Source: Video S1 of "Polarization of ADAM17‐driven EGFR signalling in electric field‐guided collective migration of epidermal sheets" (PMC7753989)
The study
The authors grow sheets of HaCaT cells, a human keratinocyte line, in an electrotaxis chamber, apply a steady electric field (EF) through agar bridges, film the cells by time-lapse microscopy, and test what the sheddase ADAM17 and EGF receptor signalling do in their behaviour.

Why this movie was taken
It is part of the basic description of untreated monolayers, with no inhibitor or siRNA. Two panels are shown side by side: left, labelled NO EF; right, labelled EF 100mV/mm, with a white arrow running from + (left, anode) to - (right, cathode). The images are greyscale transmitted light, with no fluorescent marker. Red dots, red lines and blue arrowheads are drawn on afterwards; they appear to mark selected cells and their tracks, though the paper does not explain them. The methods give one image every 5 min for 6 h; no clock is printed. Each panel has a white scale bar; its length is not stated for the movie (50 µm in the related figure).

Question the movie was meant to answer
How do cells in a HaCaT monolayer move with and without an applied electric field, and does the field change the direction or speed of their movement?

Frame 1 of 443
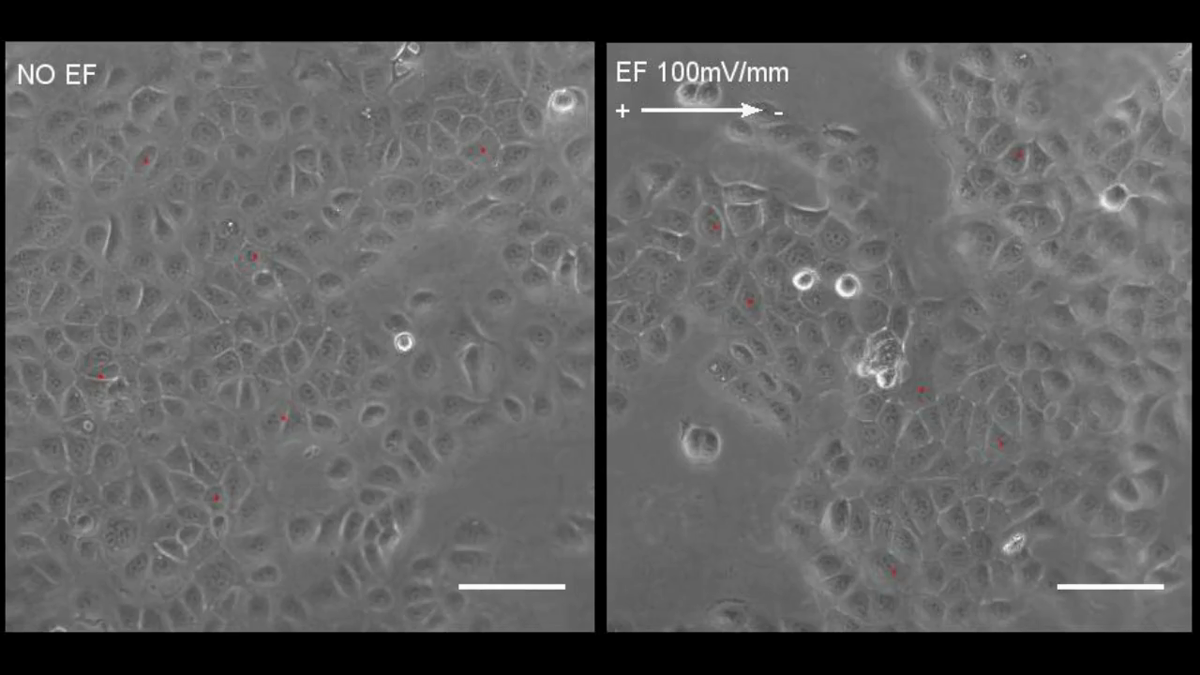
HaCaT keratinocytes grow as an epithelial sheet in which each cell adheres to the substrate and is coupled to its neighbours by cadherin junctions and desmosomes. A cell crawls by pushing out an actin-driven lamellipodium and pulling on its matrix contacts, while the junctions pass that pull to its neighbours, so groups can move together. In skin, a wound breaks the epidermal barrier and creates a voltage gradient with the wound centre as cathode; 100 mV/mm is within the range reported there. Direction depends on the cell: keratinocytes in culture have been reported to migrate toward the cathode [PMC4437307], whereas HaCaT cells and monolayers at this field strength go toward the anode [PMC11763975, PMC10365154]. ADAM17 can release EGFR ligands from the cell surface, which makes it a plausible upstream partner of EGFR in this polarity.

At the start, both populations are spread, cohesive islands: flattened polygonal cells meet along phase-bright borders, and many show nuclei with several nucleoli. Neither sheet is complete. Open substrate borders both, more extensively in the field-exposed one, so free edges could themselves bias movement. The few rounded, refractile cells are probably dividing or loosely attached, and the bright clump is probably dying cells. Six cells are marked in each sheet, most of them surrounded by neighbours. I see no common alignment with the field axis, and a single frame cannot reveal direction or speed.

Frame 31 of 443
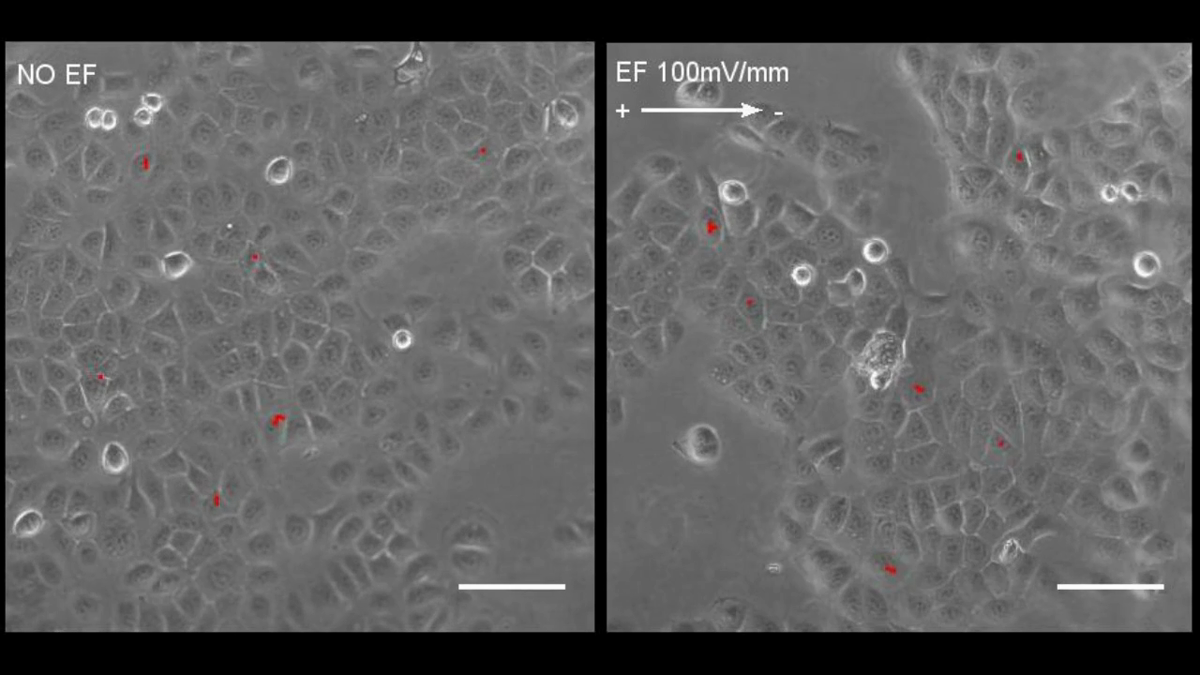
In both sheets the keratinocytes are mostly dividing rather than migrating. Without the field, two nearby cells round up and each has become a pair of small, refractile daughters by now, while several others round up within the sheet. With the field, a central cell splits early and at least one daughter is already flattening; a cell on the cathodal side has also just divided. Mitotic cells do this by loosening matrix adhesions and stiffening their actin cortex, which makes room for the spindle. This confirms division for some of the rounded cells, although one in each sheet stays round without dividing.

Locomotion is weak. Marked cells have moved less than a nuclear width, several hardly at all, and the few field-exposed cells that shifted went slightly toward the anode, too little to call directional. At one image every 5 min this is about 40 min; polarity signalling may still be building, or junctions may be holding cells back.

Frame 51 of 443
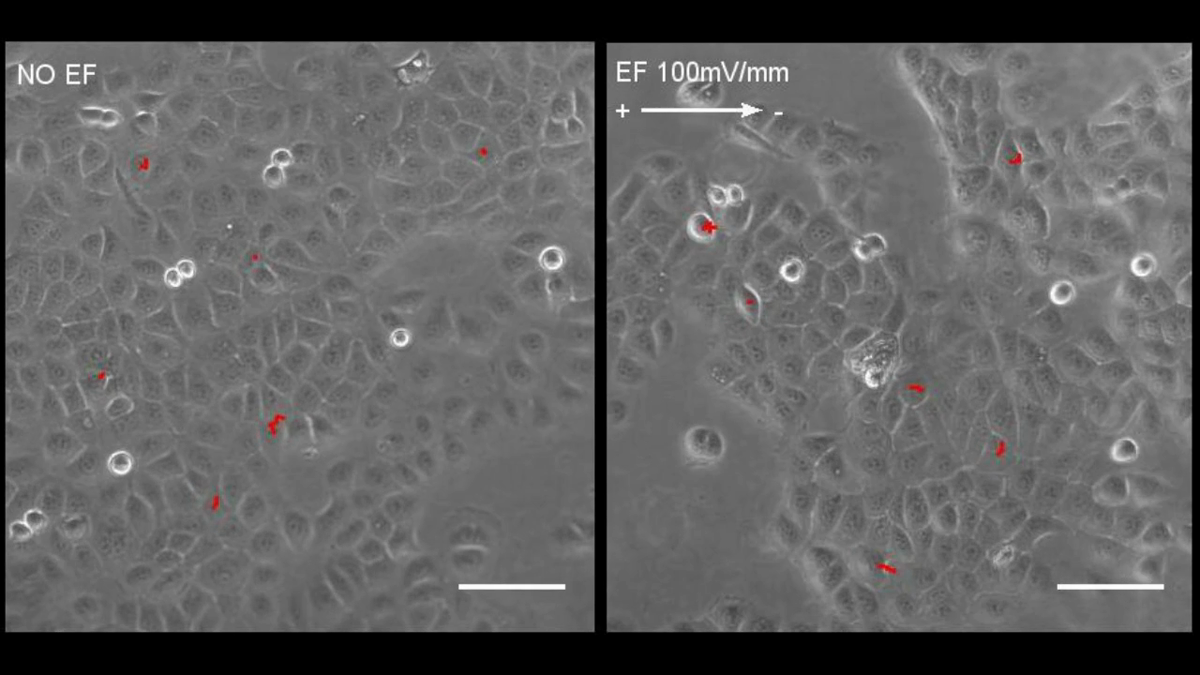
The field-exposed keratinocytes begin to share a slow drift while division still dominates both sheets. Over these 25 min nearly every part of the field-exposed sheet shifts anodally by about a twentieth of a scale bar, while the unstimulated sheet shows no net shift. The step is far less than a cell width and single tracks still look like jitter, so steering by the field and spreading into open substrate are both possible.

Without the field, three rounded keratinocytes have split into pairs, while another cell near the open area has newly rounded. With the field, the rounded cell on the anodal side has divided, and the one beside the central gap splits early and its daughters are already changing shape as they begin to respread. Others on the cathodal side are rounding. The field therefore has not visibly blocked mitosis, although a few cells in a single view cannot show whether it changes the division rate.

Two tracked cells in the field-exposed sheet also pull in their margins: one is almost round, the other a refractile spindle. They are probably entering mitosis, releasing matrix adhesions while staying tethered by retraction fibres, so their poor progress need not mean insensitivity to the field.

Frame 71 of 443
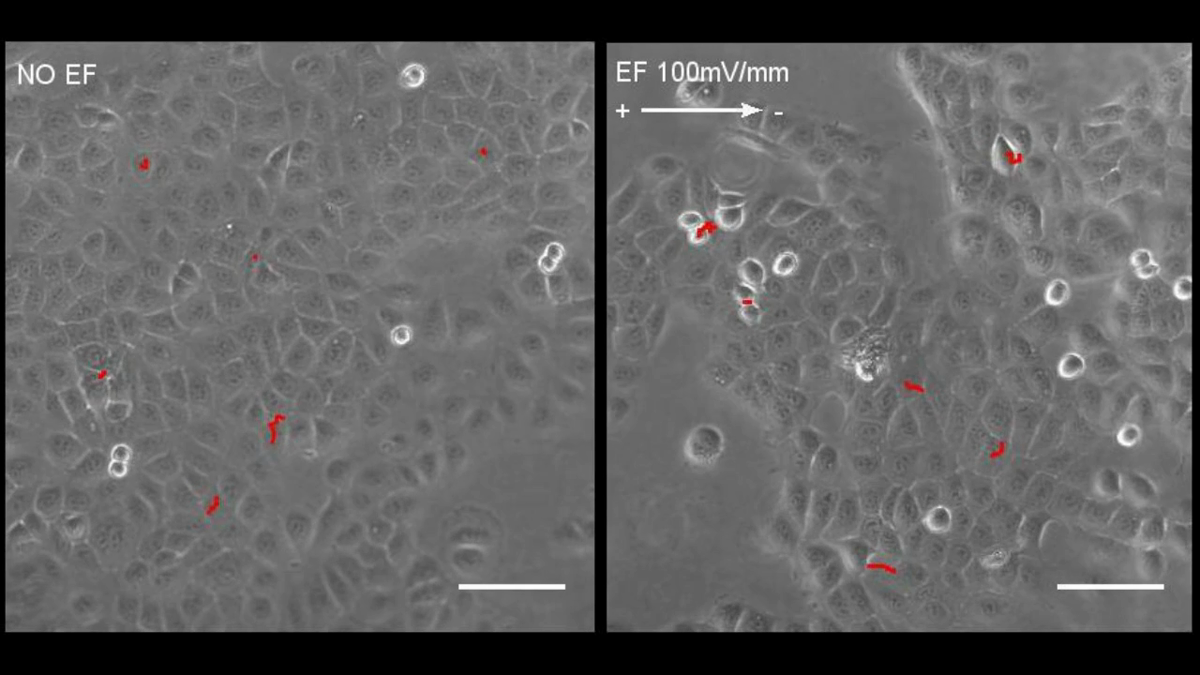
The two tracked field-exposed keratinocytes that were rounding have now divided, supporting the mitotic explanation for their poor progress. A neighbour of one has rounded up beside its daughters, and a third tracked cell, near the cathodal sheet's free edge, is drawing into a refractile spindle and is probably following. Other cells also divide or round up in both sheets, so mitosis continues with and without the field. Rounded cells can persist across the whole interval, but the visible split is abrupt, as expected when cortical actomyosin constricts after chromosome separation. Several earlier daughters have already flattened, rebuilding adhesions and rejoining the sheet.

The field-exposed cells that remain spread creep slightly anodally, most clearly the lowest marked one, which is the direction reported for HaCaT sheets in such fields [PMC10365154]. The distances are small, but unmarked cells across the sheet shift the same way by about a twentieth of a scale bar, and the unstimulated sheet has no net shift. That favours a shared response over local neighbour rearrangement, although open space on the anodal side could still contribute.

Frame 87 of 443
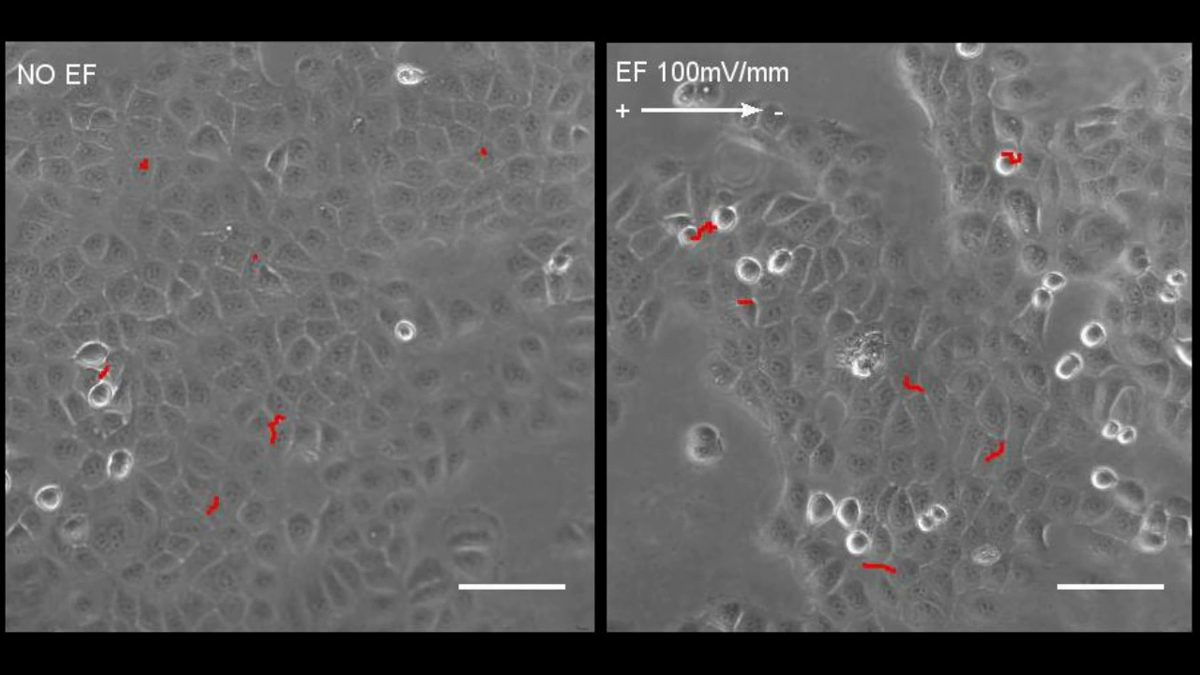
Mitosis still outpaces crawling in both sheets, and over about 20 min successive keratinocytes pass through rounding, splitting and respreading. In the field, at least three rounded cells on the cathodal and lower side divide one after another. The daughter pairs lie at different angles, so these few divisions show no common alignment with the field. Without the field, the round cell farthest from the open area pinches into two lobes that then overlap into one compact, still refractile body, so its cytokinesis may not have completed, or one daughter may lie over the other. Two other cells round up beside a marked one.

The tracked spindle-shaped cell in the field has now become fully round, strengthening the mitotic reading, though it has not yet divided. Daughters beside the anodal edge have already flattened, probably as integrin adhesions re-form and cortical tension falls.

Marked cells advance by only a fraction of a cell width. In the field, the small steps still tend toward the anode, partly reflecting daughter displacement and rounding nearby. Parts of the sheet without divisions drift anodally as well, and the unstimulated sheet does not, so the drift is not only a by-product of mitosis.

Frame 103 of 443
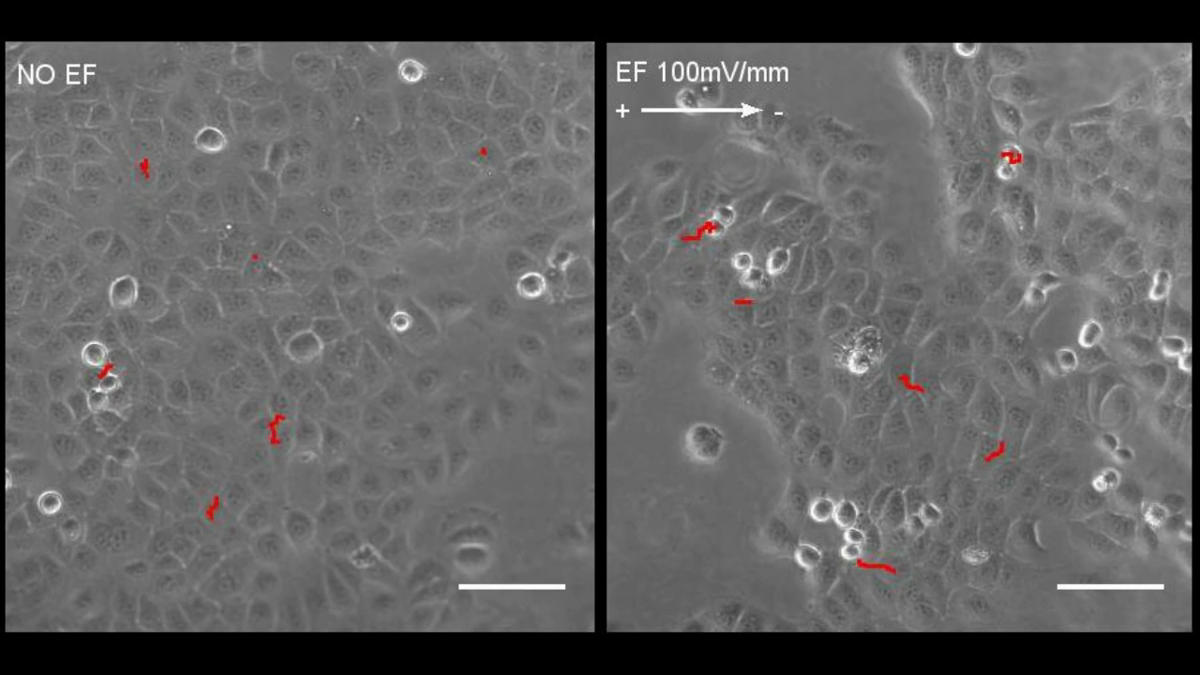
The tracked field-exposed keratinocyte that had become fully round now splits into two daughters, confirming that it was in mitosis. Several others divide too: one near the anodal group, one on the cathodal side and one beside the lowest track. The cathodal pair separates early, and one daughter has largely lost its refractile rim by the end, roughly 15 min later, so re-adhesion quickly follows cytokinesis. Nearby, a round cell turns irregular and blebbed, either through unstable cortex during division or through early death.

Without the field, one of the two round cells beside a marked cell divides, while others round up across the sheet. Mitosis thus continues in both conditions.

Four field-exposed tracks lengthen slightly toward the anode, including a marked cell among spread neighbours, and unmarked cells across that sheet shift with them, while control cells mostly jitter. The repeated, sheet-wide direction makes random jitter and pushing from a few dividing neighbours less convincing; spreading into nearby open substrate remains an alternative to steering by the field.

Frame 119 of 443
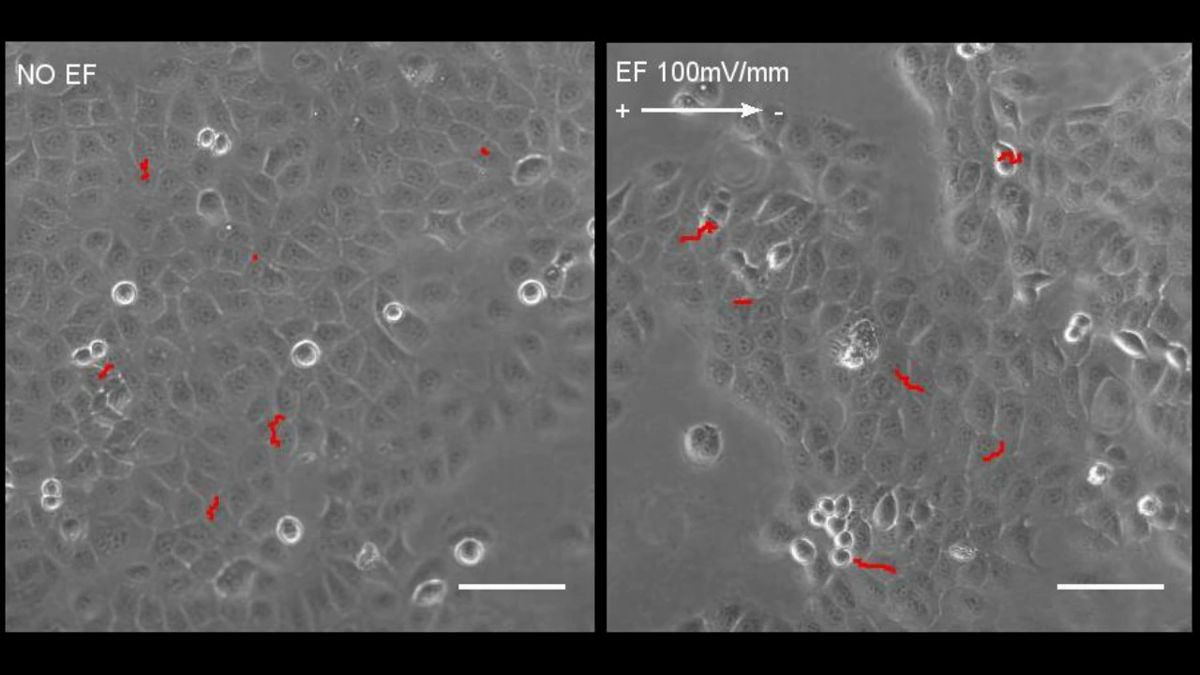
Both sheets are still pushing keratinocytes through mitosis while crawling stays minimal. Without the field, the round cell beside a marked cell and another far from the open area split early, and a third splits at the end. Several more become fully round, some from a barely raised outline, as cortical tension rises and matrix adhesions loosen.

In the field, a round cell on the cathodal side divides early, and cells in the lower cluster split into a packed group of small daughters. Earlier daughters near the anodal edge lose their refractile rims and spread as they re-form adhesions. The blebbed cathodal cell instead stays compact and irregular while neighbouring daughters flatten, so early death now seems likelier than cytokinesis.

The marked field-exposed cells gain only tiny steps, mostly anodal and clearest in the central spread cell. That continues the earlier drift, which the unmarked cells around them share, though nearby divisions could add to it locally.

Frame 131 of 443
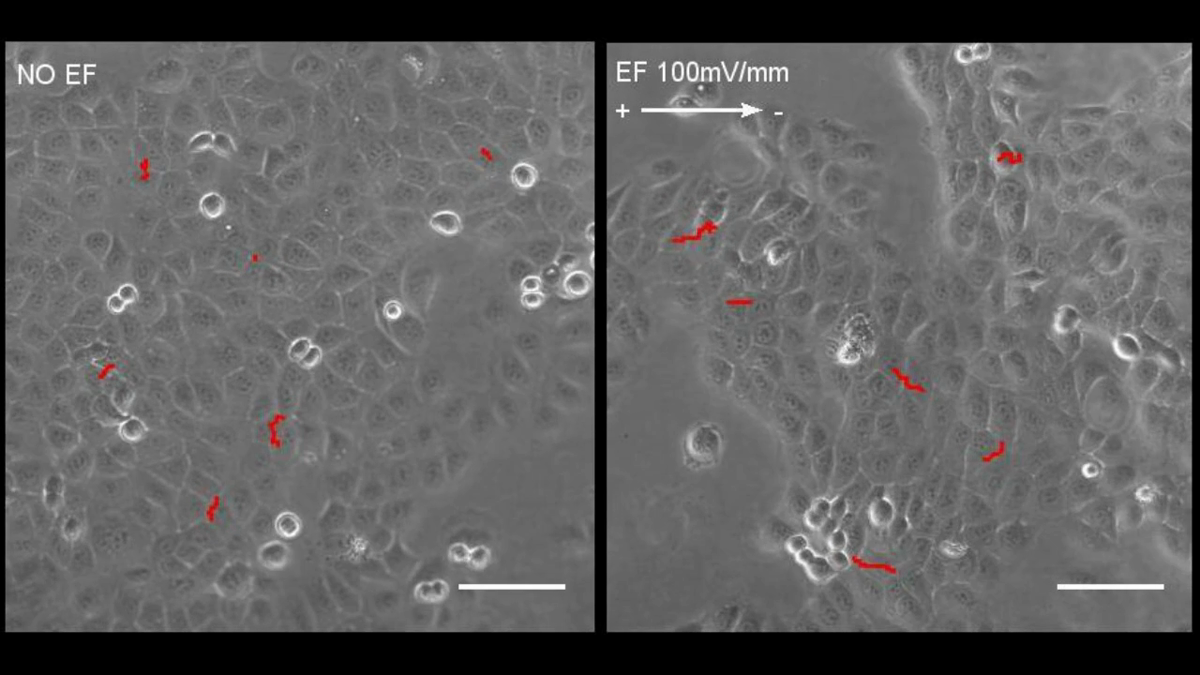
Mitosis now runs faster in the unstimulated sheet than in the field-exposed one, although this short interval cannot show that the field suppresses it. Without the field, five rounded keratinocytes split, most of them in the central and lower sheet, while earlier daughters flatten into neighbours. A concave-sided spread cell becomes a smooth oval within about 5 min, as expected when cortical tension rises and adhesions loosen together.

In the field, one cell divides in the packed lower cluster, and the cathodal spindle-shaped cell rounds up, probably entering mitosis. The blebbed cathodal cell shrinks to a small refractile body while the cells around it stay flat, strengthening the case for death.

The marked field-exposed cells nearest the anodal free edge each gain a little under a tenth of a scale bar anodally, and the central one shifts slightly; the others stall. Since the largest marked steps lie toward open substrate, edge-driven spreading may contribute. It is not the whole story, because unmarked cells throughout the sheet, including its cathodal side, also shift anodally.

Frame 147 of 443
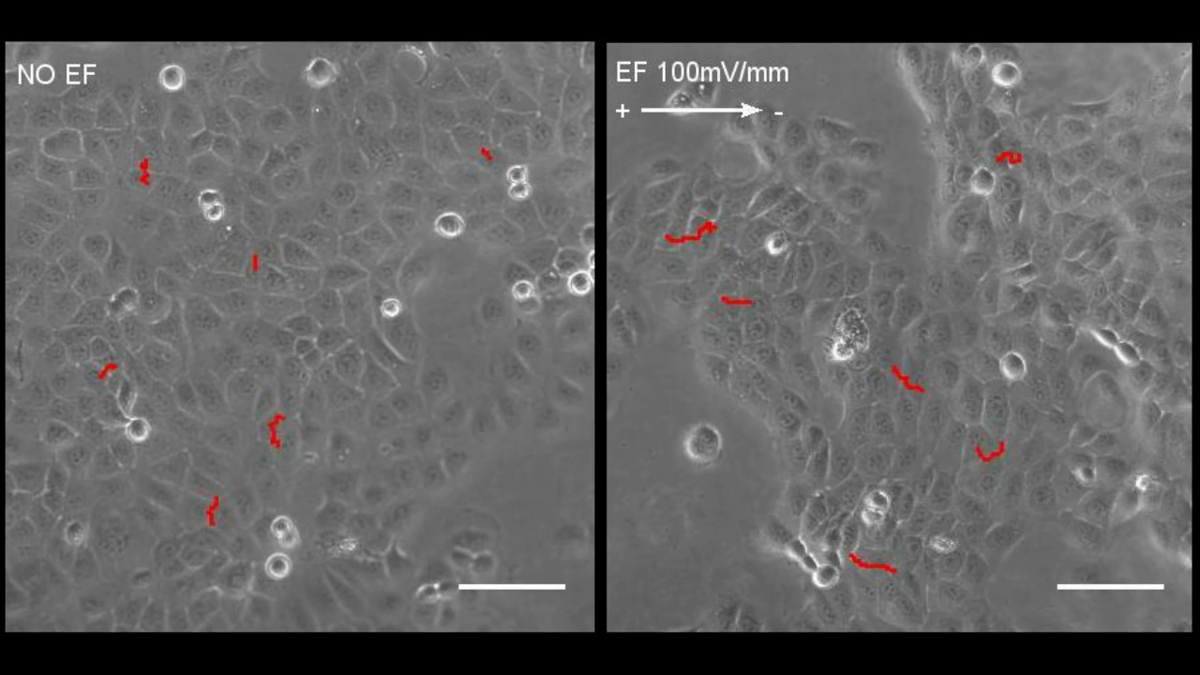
Division now looks similar in the two sheets, so the last interval's gap gives no sound evidence that the field suppresses mitosis. Without the field, three round keratinocytes split and two more round up near each other. With the field, an oval cathodal cell splits early and a cell above the lowest track follows, while three others round up, one going from flat polygon to refractile ball within about 10 min as its cortex stiffens and its matrix grip loosens.

Recovery is also quick. The central control pair loses its refractile rims and flattens among its neighbours in about 10 to 15 min, and much of the packed field-exposed cluster respreads, probably as new integrin adhesions form. The cathodal daughters instead stretch apart along their division axis.

Crawling remains slight. Three field-exposed cells nearest the anodal free edge inch anodally and the central one nearly stalls. The lower cathodal-side cell turns onto an oblique course but takes one of the largest anodal steps, about a tenth of a scale bar, although it lies deep in the sheet. Spreading at the nearest free edge alone does not easily explain that step.

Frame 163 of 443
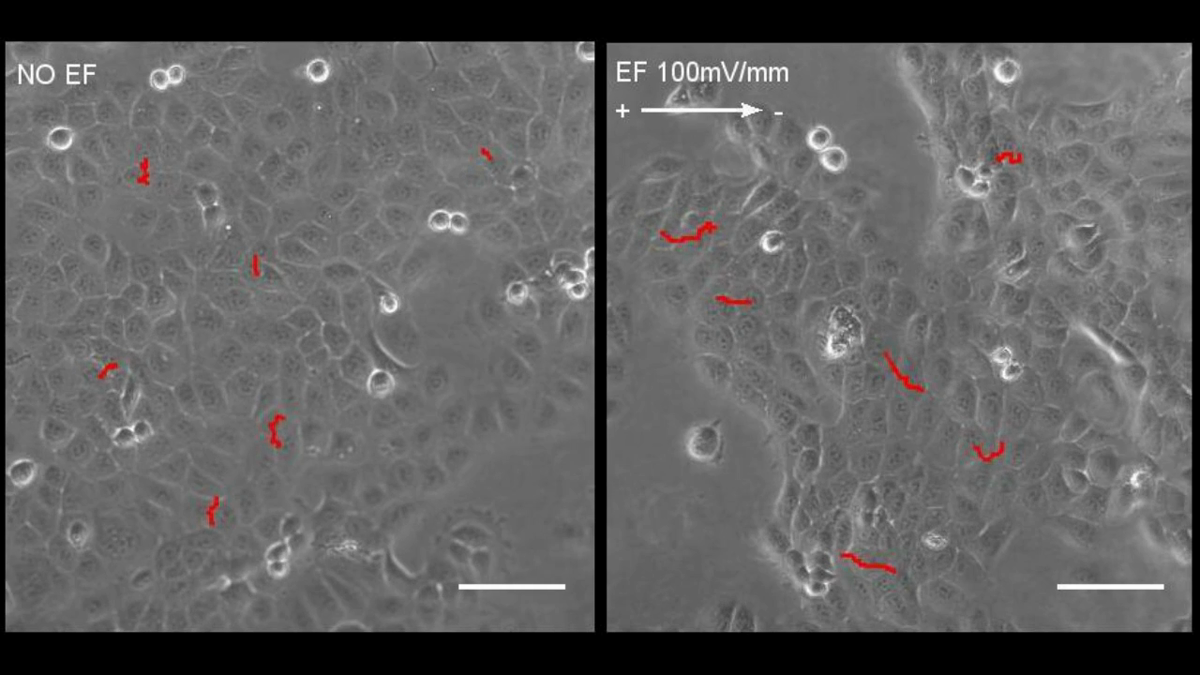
Several unstimulated keratinocytes divide together here: four round cells split, two early and two late, while three more round up. With the field, the round cell next to the uppermost track splits and one in the packed lower cluster divides. A central cell elongates, then pinches into two blebbed daughters, probably because cortical tension peaks during cytokinesis, so blebbing alone does not signal death. The bright pair beside the central gap is not a division: two flat neighbours rounded up minutes apart, perhaps sisters with matched cell cycles.

Control tracks hardly change, but five of the six field-exposed ones gain a little anodally. The central cell takes the largest step, despite nearly stalling before, and moves obliquely. The debris clump embedded in the sheet shifts the same way, while the isolated round cell on open substrate stays put. This argues against stage drift and suggests junction-coupled cells moving collectively, pulled perhaps by the anodal free edge or steered by the field. No marked cell yet heads toward the cathode.

